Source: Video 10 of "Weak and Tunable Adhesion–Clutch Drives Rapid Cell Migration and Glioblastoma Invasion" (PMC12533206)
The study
The authors ask how migrating cells exert force on their surroundings. They examine shootin1b, a splice variant of a neuronal protein that links actin filament flow to cell adhesion molecules, comparing mouse dendritic cells with and without it in several settings.

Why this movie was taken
It puts the two genotypes side by side in the same tissue. Bone marrow-derived dendritic cells, matured with LPS, were dye-labelled: wild type with CMFDA (green) and shootin1b knockout with CMTPX (expected to be the magenta here; the frames carry no labels). They were mixed 1:1 and placed on a 320 µm mouse lymph node slice for 60 min, and cells that had not entered were washed off. The slice, itself not stained, was perfused with oxygenated medium at 37 °C. Confocal stacks (10 µm z-spacing, 40-50 µm total depth, starting more than 10-25 µm below the surface) were taken every 30 s for 60 min. Single panel; no clock or scale bar is visible in the first and last frames, and how the stacks were combined is not stated.

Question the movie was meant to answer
How do wild-type and shootin1b knockout dendritic cells move within lymph node tissue, and do they differ?

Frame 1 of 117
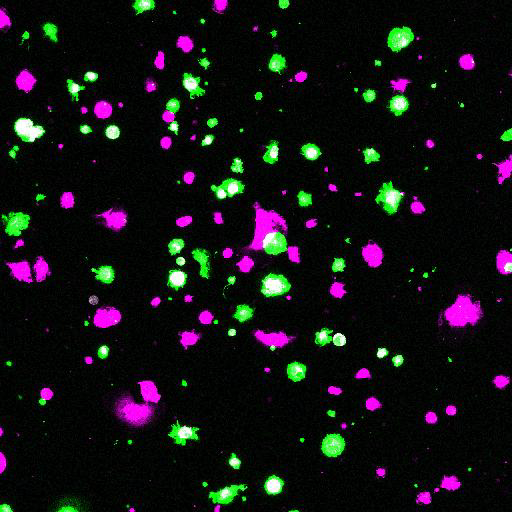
Two populations of LPS-matured dendritic cells share one lymph node slice: CMFDA-labelled wild-type cells and, presumably, CMTPX-labelled shootin1b knockouts. They are intermingled among unstained lymphocytes and stromal fibres, so both genotypes meet broadly the same tissue. LPS maturation normally raises CCR7, which lets dendritic cells follow CCL19 and CCL21 made by the node's stroma. In other work, dendritic cells in 3D can advance without integrins, by actin polymerising at the front and myosin contracting the rear. To move, that inward-flowing actin must still gain purchase on the surroundings. Shootin1b is a candidate clutch, coupling the flow to adhesion molecules so that it becomes traction. Losing it might let actin slip and slow the cell, unless friction or shape-based pushing compensates.

Cells of both genotypes have entered and retain dye. Many are rounded, while others put out short spikes or ruffled edges, and a few of each genotype are elongated. One small CMFDA body trails a thin curved strand, perhaps a retraction fibre. The smallest bodies may be fragments or parts of cells at the edge of the imaged depth. Some CMFDA cells also show signal in both channels, probably bleed-through, so they need not be mixed-genotype cells. Shape alone does not separate the genotypes here, and speed cannot yet be judged.

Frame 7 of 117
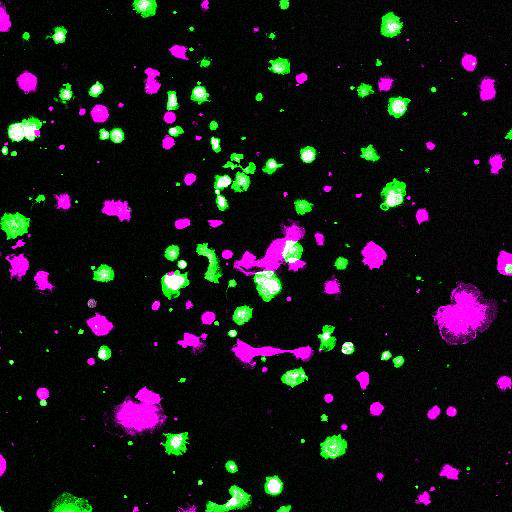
Cells of both genotypes are actively reshaping, but over these roughly 3 minutes most shift by less than a cell body. Many small bodies barely move, so slice drift is not producing the changes. The large central knockout withdraws its broad upper edge while extending a process toward neighbouring knockouts and a lobe on the opposite side. Below it, another knockout stretches from a compact crescent into two lobes joined by a thin bridge, probably competing fronts or a rear slow to release, though two overlapping cells separating remains possible. The big knockout at the tissue's far side gains a faint, thin veil, suggesting actin-driven spreading, or a move into the imaged depth.

Among wild-type cells, a tight cluster loosens and puts out branched protrusions, and an elongated cell near the lower edge bends and broadens. Losing shootin1b therefore does not abolish protrusion or retraction. Whether it weakens traction needs net displacement over longer tracks.

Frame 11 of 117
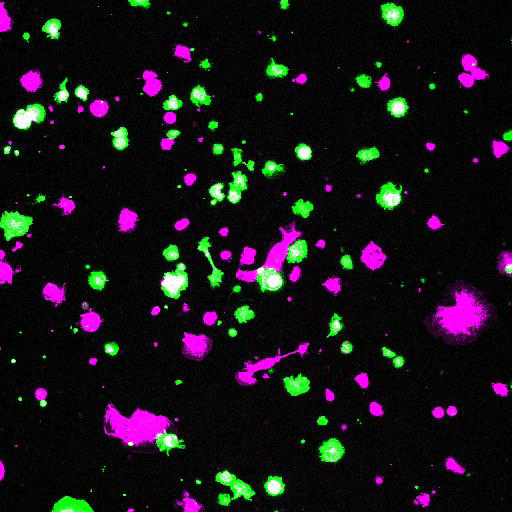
Cells of both genotypes are stretching between separate holds on the tissue, so this behaviour does not depend on shootin1b. The two-lobed knockout keeps its bridge while its far lobe shrinks to a small tip that stays nearly in place. Its cytoplasm gathers in the bridge, and a new lobe grows at the opposite end. This favours one cell with a slowly releasing end over the two separating cells I allowed earlier. An elongated wild-type cell beside the central knockout narrows at its waist into a similar dumbbell, probably two ends pulling apart or squeezing through a gap.

The large knockout near the lower edge spreads both ways, gaining a streaked margin on one side and reaching a wild-type neighbour on the other; overlap in depth could mimic contact. In the upper tissue, another knockout splits into two lobes and moves about a cell body to abut a knockout neighbour. Knockouts can therefore still displace, but two minutes cannot rank the genotypes' speeds.

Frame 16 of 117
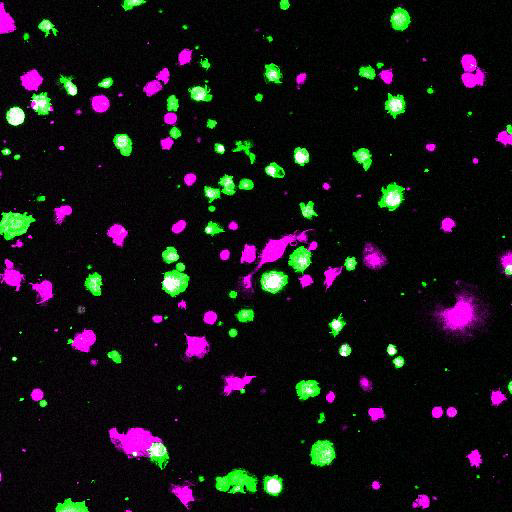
Stretched cells of both genotypes now let go at one end, the release step of migration. The two-lobed knockout loses its long bridge within about 30 s: the far tip snaps back toward the body, then creeps in more slowly. That is probably stored tension and myosin contraction acting as a hold gives way. The opposite end advances only slightly, leaving a compact, spiky cell, so recoil explains more of the shift than forward crawling.

The wild-type dumbbell resolves similarly over a minute or so, draining its lower lobe through the waist into the upper one. It then moves farther that way, past its original upper end.

The large central knockout instead thins into a spindle: its rear narrows to a tail whose tip stays nearly in place while slender processes extend ahead. Without shootin1b it still seems able to hold tissue under tension, so other attachments or entanglement must contribute. The large knockout near the lower edge withdraws its streaked margin. Many rounded cells of both genotypes hardly move.

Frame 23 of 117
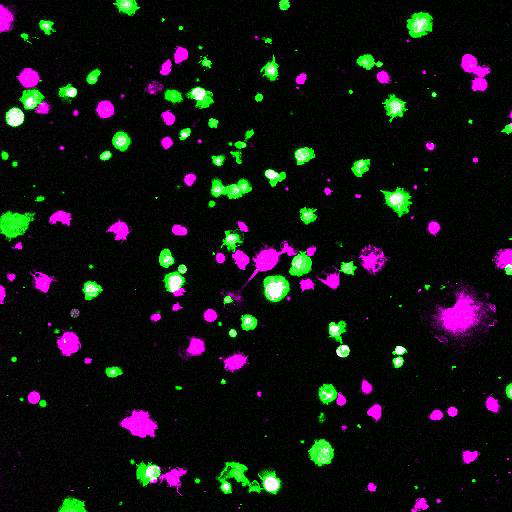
Being stretched does not commit these cells to a direction. The central knockout fails to follow its leading processes: they shorten to a small knob while the body rounds up and slides back toward its still-taut, thinning tail. The end I called the front was therefore the one to yield, probably because the tail holds more firmly as cortical myosin contracts, though entanglement could also hold it.

Other knockouts do translocate. The spiky knockout below it creeps about a body length over 3.5 minutes, gradually rather than in a snap, so here protrusion and contraction are probably generating usable traction without shootin1b. The large veiled knockout instead keeps its body in place while its veil gains ruffled patches, so protrusion alone does not move it.

Near the lower edge, a wild-type cell leaves the large knockout, which shifts the opposite way, and meets another knockout. A nearby wild-type cell opens into a thin arched sheet, probably by spreading and local retraction. Both genotypes include movers and stationary cells; no speed difference is evident yet.

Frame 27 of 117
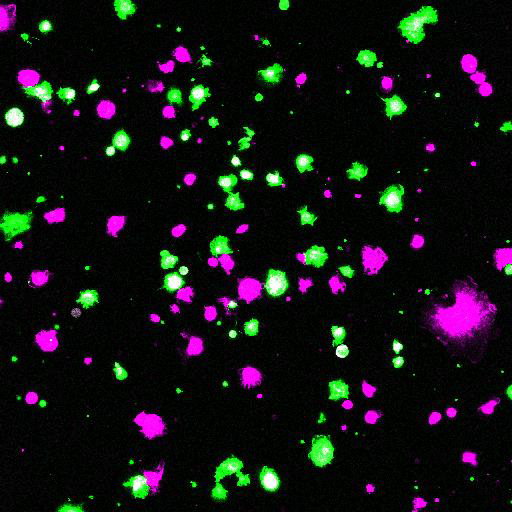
The central knockout finishes its reversal by hauling itself onto its tail. Its last leading lobe disappears first; then over about 1.5 minutes the body moves more than its own width toward the tail's hold, and the tail shortens until the cell is round. No broad new front forms there, so cortical contraction against a firm attachment or entanglement is the likelier engine. This strengthens the view that force can be transmitted without shootin1b. Faint knockout material persists near the hold, perhaps a tail remnant or a separate cell.

Two other knockouts advance without a long tail. One in the lower left travels steadily in one direction for about a body width; the spiky one goes about as far but turns on the way. The veiled knockout again spreads without moving its body.

Among wild-type cells, a round one in the upper tissue stretches into a bent, two-lobed shape, a cluster separates further, and the thin arched sheet thickens as its cytoplasm gathers. Genotype speeds remain unranked.

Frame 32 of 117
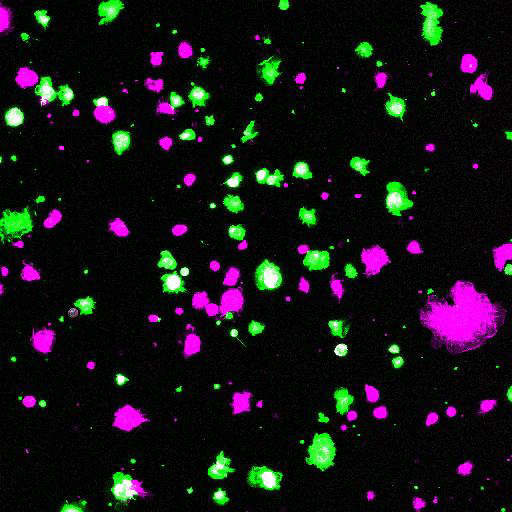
The central knockout now advances in the way the last interval lacked: it fills a lobe ahead of itself, then pulls its body up to it. Over the first two minutes a thin process thickens between the round body and the faint, branched material near the old hold, where a small CMFDA body also sits. That material becomes a dense, spiky lobe while the body only creeps. In the last 30 s the body then closes the gap, jumping about half its own width. The faint material was therefore probably a thin part of this cell rather than a separate cell, though contact with and capture of a remnant remains possible. A slow build-up followed by a jump suggests contraction onto the forward lobe as a rear contact yields, so force probably still reaches the tissue without shootin1b; steady flow of cytoplasm would fit less well.

The spiky knockout travels about a body length, and the large one in the lower left somewhat less. The veiled knockout fills broad marginal lobes without translocating.

Among wild-type cells, one above the central knockout moves about a body length, the two-lobed upper cell straightens and shifts, and a smooth cell near the lower edge spreads ruffles. Movers in both genotypes still overlap in displacement, so no ranking is possible.

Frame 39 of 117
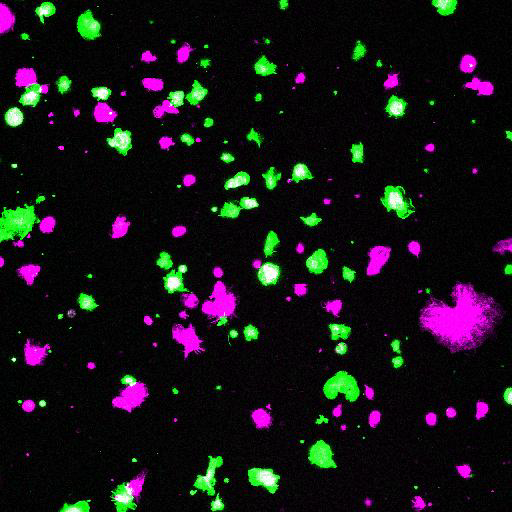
Both genotypes sustain directed travel, and one wild-type cell now gives a clear example. Above the large bright wild-type cell, a rounded cell lengthens into a leaf shape and advances steadily, about two body widths in 3.5 minutes. That even pace suggests protrusion coupled to rear contraction rather than recoil. A small knockout body beside it shifts roughly the same way, more slightly, so a shared path or local cue is possible. The spiky knockout continues for about a body width, and the large lower-left knockout moves somewhat less, reaching a small wild-type cell.

Between the knockout cluster and the spiky cell, another knockout first extends a faint veil, which then fills with cytoplasm while spikes form opposite; its body barely moves. Near the lower edge, a wild-type cell broadens into a horseshoe, probably splitting its front around an unstained obstacle. The knockout cluster tightens, by contact or overlap in depth. The large veiled knockout remains in place. These few tracks cannot rank the genotypes.

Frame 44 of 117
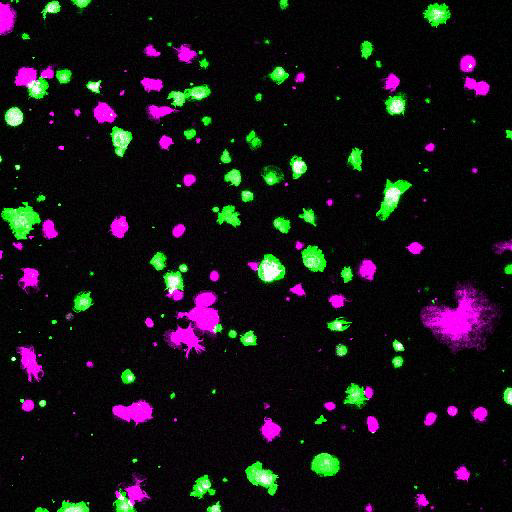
The horseshoe wild-type cell near the lower edge now commits to one side. Over about a minute its arm away from the small knockout withdraws, leaving a crescent, and the rest gathers around the other arm as a compact, spiky cell. This supports a split front in which one arm wins, though the proposed obstacle remains unseen. The large wild-type cell above the veiled knockout folds its curled ruffles into a wedge, broad at one end and tapered at the other. It polarises before translocating much, while the leaf-shaped cell continues for about a body length, rounds and turns.

In the knockout cluster, a rounded lobe separates from the main body, which shifts about half its width toward the spread cell below; lobe formation or uncovering of an overlapped cell could explain this. The lower-left knockout stretches into two lobes and leaves its small wild-type neighbour behind, so their contact was transient or only overlap. The veiled knockout dims outward without moving, probably thinning or leaving the imaged depth. Speeds still cannot be ranked.

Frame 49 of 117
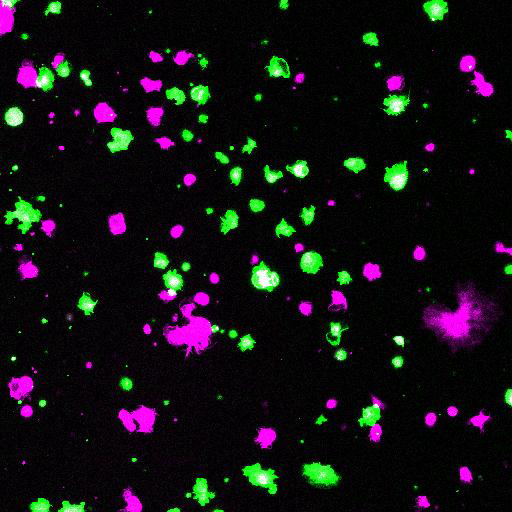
Cells of both genotypes turn polarity into travel over these 2.5 minutes. The large wild-type wedge releases its tapered end, mostly within the last minute, and its body gathers into the broad end and shifts by about its own width. The taper was therefore the rear, and myosin contraction probably cleared it once its hold failed. The former horseshoe wild-type cell now moves steadily by about a body length, as expected once one arm has won, and reaches another knockout.

Two knockouts cover similar distances relative to their size. The spiky elongated one at the left travels as it compacts, and a small one near the centre moves quickly, then slows.

In the main knockout cluster, the large body slides onto the spread cell until their outlines merge, leaving the rounded lobe behind. This favours that lobe being a separate, uncovered cell.

Several cells of both genotypes form arched or looped margins around unstained space, perhaps ruffles bending around lymphocytes or closing into cups. Speeds remain unranked.

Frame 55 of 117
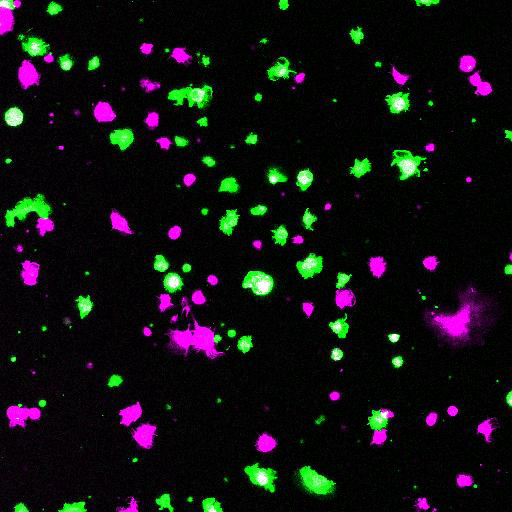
Wild-type and knockout cells both convert reshaping into displacement, but on different timetables. In the upper left, a wild-type cell leaves its knockout neighbour and travels more than a body length over 3 minutes, fastest in the later part. At the lower left margin, a looped knockout moves about a body width, mostly in the last 1.5 minutes, and reaches a small knockout body.

Other cells invest in protrusion. The large wild-type cell in the upper right opens a broad sheet, then partly withdraws it into arched arms while its body advances only modestly, probably as actin-rich fronts probe around unstained lymphocytes. A spiky wild-type cell at the left similarly becomes an arch beside a knockout.

The loop on the small central wild-type cell breaks into spikes within 30 s, favouring a transient ruffle over a closing cup. The paired lower-left knockout lobes part without a lasting bridge, so they were probably two cells. The veiled knockout dims marginally but stays put. Speeds remain unranked.

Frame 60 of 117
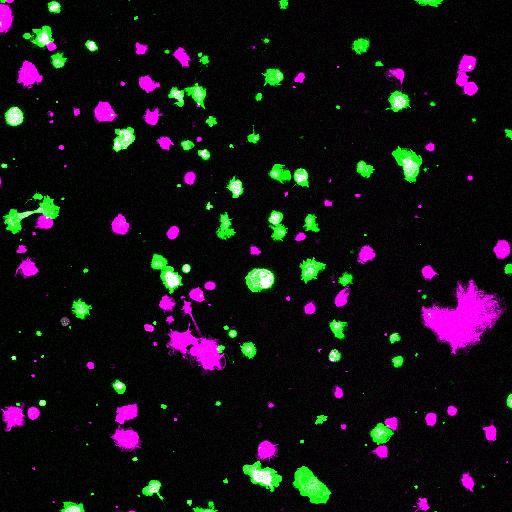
Wild-type cells now divide their mass between opposing ends, while several knockouts keep moving without long tails. The wild-type arch at the left drains from its middle, leaving two spiky lobes on a thin bridge within about a minute. Neither lobe wins, so both ends probably hold tissue under tension, though two parting cells remain possible. The large upper-right wild-type cell keeps its looped arms until the last 30 s, then presents one broad front, consistent with competing ruffles merging or retracting. A small central wild-type cell speeds up and meets a neighbour about a body length away.

A knockout beyond the large veiled one enters from the tissue's side, and another above it advances steadily by about a body width, so both genotypes still displace.

The veiled knockout brightens throughout within 30 s without moving its body. That is too abrupt for spreading alone and suggests a shift relative to the imaged depth, so its earlier dimming was probably also a depth effect rather than thinning.

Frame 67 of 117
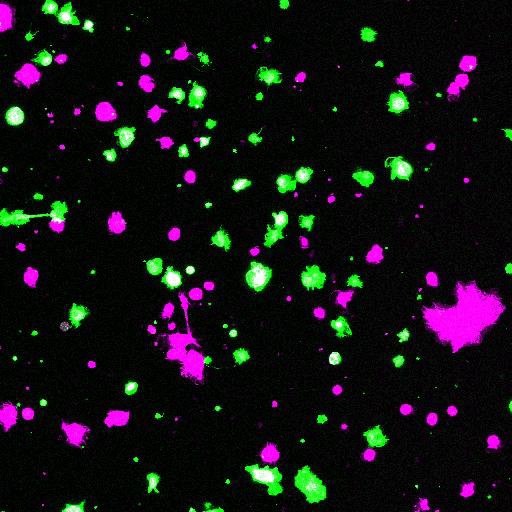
A shootin1b knockout now makes one of the clearest directed runs so far. The lower-left knockout leaves its paired neighbour and advances nearly two body widths in 3.5 minutes, in fairly even steps and without a long tail. Continuous protrusion and rear contraction fit that pace better than recoil, so usable traction or pushing persists without shootin1b. A wild-type cell in the upper left covers about one and a half of its own widths, so the two overlap and speeds remain unranked.

Other cells stay held. The wild-type dumbbell's bridge lengthens and thins as its lobes draw apart over a knockout neighbour. In the knockout cluster, a body shifts about half its width while the long process swings with it, its far end almost fixed, as a tether would.

The large upper-right wild-type cell withdraws its broad front to a curled arm, so that commitment was brief.

The veiled knockout fades and recovers while the cluster's spikes vanish and return, supporting a shared shift in imaged depth.

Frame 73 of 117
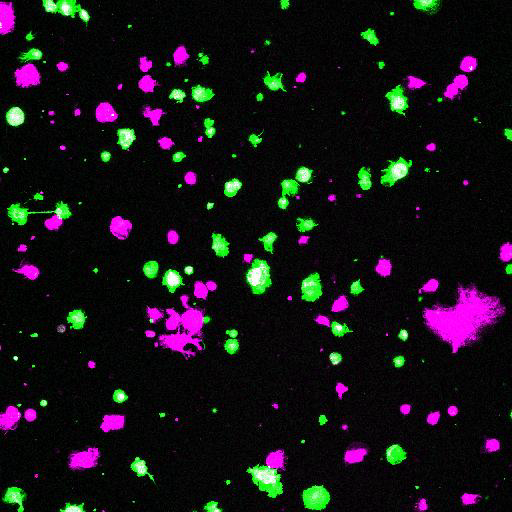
The tether in the knockout cluster now pays out its tension. For about two minutes the long process stays taut; then, within about a minute, it shortens to a knob whose far end hardly moves. The large body below and its smaller companion travel together more than a body width toward that hold, past the spread knockout, which stays nearly in place. Such a delayed, fast shift fits elastic recoil plus myosin contraction after a lower hold failed. It supports the tether reading and a firm attachment or entanglement without shootin1b. The small CMFDA body makes the same jump. It has kept beside this large body, the former central knockout, ever since that cell pulled itself onto its old hold, so it is probably stuck to it and towed rather than crawling.

The lower-left knockout instead keeps its gradual advance for about another body width, slowing and turning late.

Near the lower edge, a wild-type cell leaves its knockout neighbour by more than a body width and rounds up; another advances with a thin tail trailing. The wild-type dumbbell compacts into two spiky lobes on a thread, still undecided. Both genotypes keep moving, and speeds remain unranked.

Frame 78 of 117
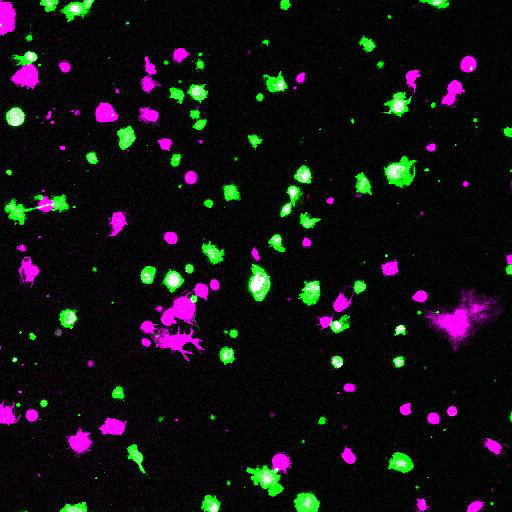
The large body in the knockout cluster now peels away from the spread knockout, which stays put. Over the first minute a row of parallel threads opens between them, and by the end a comb of spikes remains on the spread cell's edge. These are probably retraction fibres at persistent contacts, though spikes growing from the spread cell would look similar. Their merged outlines therefore reflected adhesion or overlap, not fusion. The body absorbs the tether's knob as it advances well over half its width, and the small CMFDA body travels with it, supporting attachment.

In the upper left, a knockout moves onto the wild-type dumbbell's bridge within a minute, then stays stretched along it. The bridge survives, so they may touch or lie at different depths.

A small wild-type cell travels steadily by just over a body length, and the tailed wild-type cell advances with its tail following, so that rear releases gradually. The lower-left knockout slows and becomes spiky. Genotype speeds remain unranked.

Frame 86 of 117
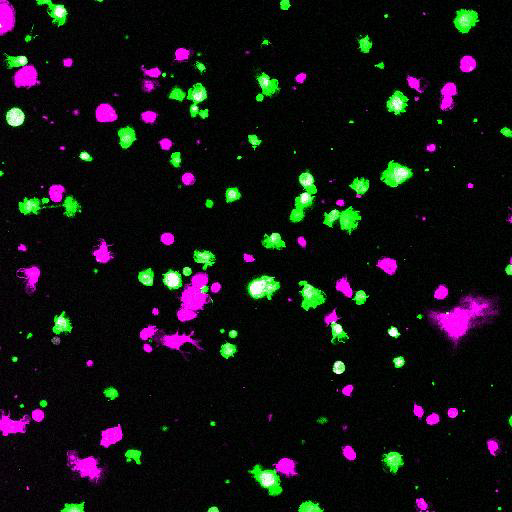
The large knockout in the cluster completes its separation: over about 2 minutes it and its smaller companion leave the spread knockout and gather with the rounded neighbour ahead. The abandoned comb then shortens while the spread cell stays put. That fits contacts releasing, but still does not show which cell made the threads. The small CMFDA body keeps moving with them.

Above the lower-left group, a knockout travels more than a body length without a long tail, and the former lower-left runner resumes by about a body width as its margin becomes ragged and veiled. Sustained displacement therefore remains possible without shootin1b.

The large central wild-type cell instead rounds up and re-extends roughly at right angles, so it repolarises before moving. Both lobes of the wild-type dumbbell shift the same way, the rear one mostly in the last 1.5 minutes, favouring one tethered cell, though two linked cells remain possible. The knockout slips off their bridge and rounds up, so that contact was transient or only overlap. Speeds remain unranked.

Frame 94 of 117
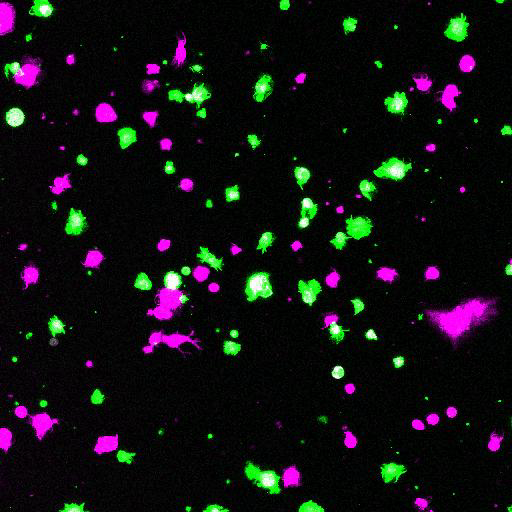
The wild-type dumbbell finally resolves, supporting one tethered cell rather than two. Over about 2 minutes the rear lobe is drawn toward the leading one, which advances little; they meet and the cytoplasm gathers into one spiky body. That gradual approach fits a slowly yielding rear hold and myosin contraction, not abrupt recoil, though two cells overlapping is not strictly excluded.

The ragged lower-left knockout turns its veil into travel: it narrows to a wedge, then covers nearly two body widths in about 4 minutes at a fairly even pace, re-spreading as a star. Sustained propulsion without shootin1b is again clear. Another knockout rounds up as it moves out of the imaged field beside it.

In the cluster, the large knockout and its companion turn along a round wild-type cell and leave their rounded neighbour, so that grouping was brief. The small CMFDA body follows, still consistent with towing. Higher up, a rounded knockout elongates with branched spikes in the last 1.5 minutes without translocating. Speeds remain unranked.

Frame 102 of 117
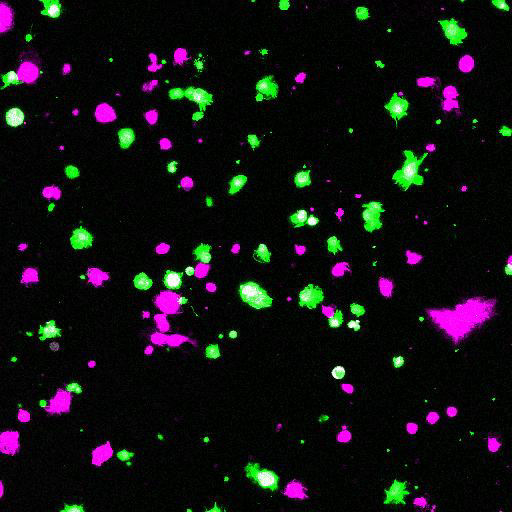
Wild-type and knockout cells both travel and meet, and these contacts may steer or stop them. In the lower left, the star-shaped knockout first pauses, then covers about a body width within the 4 minutes, while a small wild-type cell approaches it by more than its own length. They end side by side, so a shared path or cue is possible, as is chance. Right of centre, another knockout moves over a body width, mostly in the first half, then slows and tapers.

The ruffled wild-type cell and its smaller neighbour close from both sides until their outlines meet. The large upper-right wild-type cell turns its long axis and sends out branched arms, with modest advance, while the large central one absorbs its loops into a smooth ovoid, probably as actin ruffles collapse.

A central knockout's thin loops also vanish within about 30 s. In the cluster, the companion reverses toward the spread knockout, so its departure was temporary; the spread cell withdraws its branches. Speeds remain unranked.

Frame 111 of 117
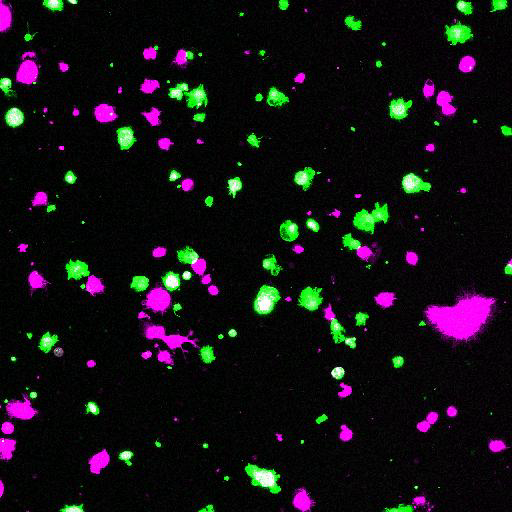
Contacts between the two genotypes form and break without halting travel. The small wild-type cell and the star-shaped knockout in the lower left part, so their meeting was brief. The knockout spreads spikes for about 2.5 minutes with little advance, then covers roughly a body width in the last 1.5, probably as its rear releases and contraction transmits force without shootin1b. A nearby large wild-type cell instead moves over a body width fairly evenly and reaches another knockout.

In the cluster, one lobe of the spread knockout leaves as a rounded body and the companion moves into its place. The spread cell I treated as one was therefore probably two overlapping cells, though division into fragments is possible; the remaining part re-extends branches. In the last minute the small CMFDA body begins to be left behind as the large knockout shifts away, so any tow has loosened.

The large upper-right wild-type cell withdraws its branched arms into a rounded body with one lobe. The touching wild-type pair narrows at times to a thin seam but stays in contact as it shifts, so this meeting lasts longer. Speeds remain unranked.

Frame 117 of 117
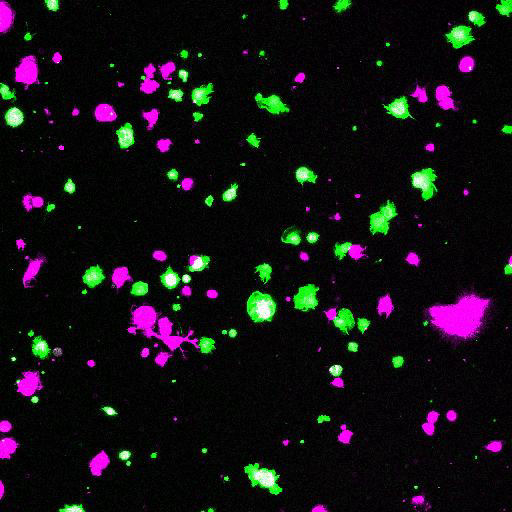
Wild-type and knockout cells are still travelling at the end, and clear runners occur in both genotypes. In the left half, a knockout leaves the large wild-type cell it was touching and goes more than its own width in 3 minutes, while the wild-type cell follows by somewhat less, so a shared path or cue is possible. In the upper tissue, a small wild-type cell advances fairly evenly by more than its own width to the edge of the field. The large knockout at the lower left instead reaches the edge, pauses for about a minute and turns back, then covers about a body width in the last 1.5 minutes, so it probably repolarises before protrusion and rear contraction move it again.

The large cluster knockout gradually returns nearly a body width toward the spread cell, so its separation, which I called complete, was temporary. The small CMFDA body does not follow, so they have now parted. Another knockout at the left margin lengthens into a spindle with looped edges but barely travels. Just above the cluster, a wild-type cell and a knockout overlap, by contact or in depth.

The veiled knockout has kept its body in place throughout while its visible margin repeatedly grew and shrank, partly because the imaged depth shifted. Shootin1b is therefore not indispensable for movement here, but whether it raises speed needs tracking of all cells.

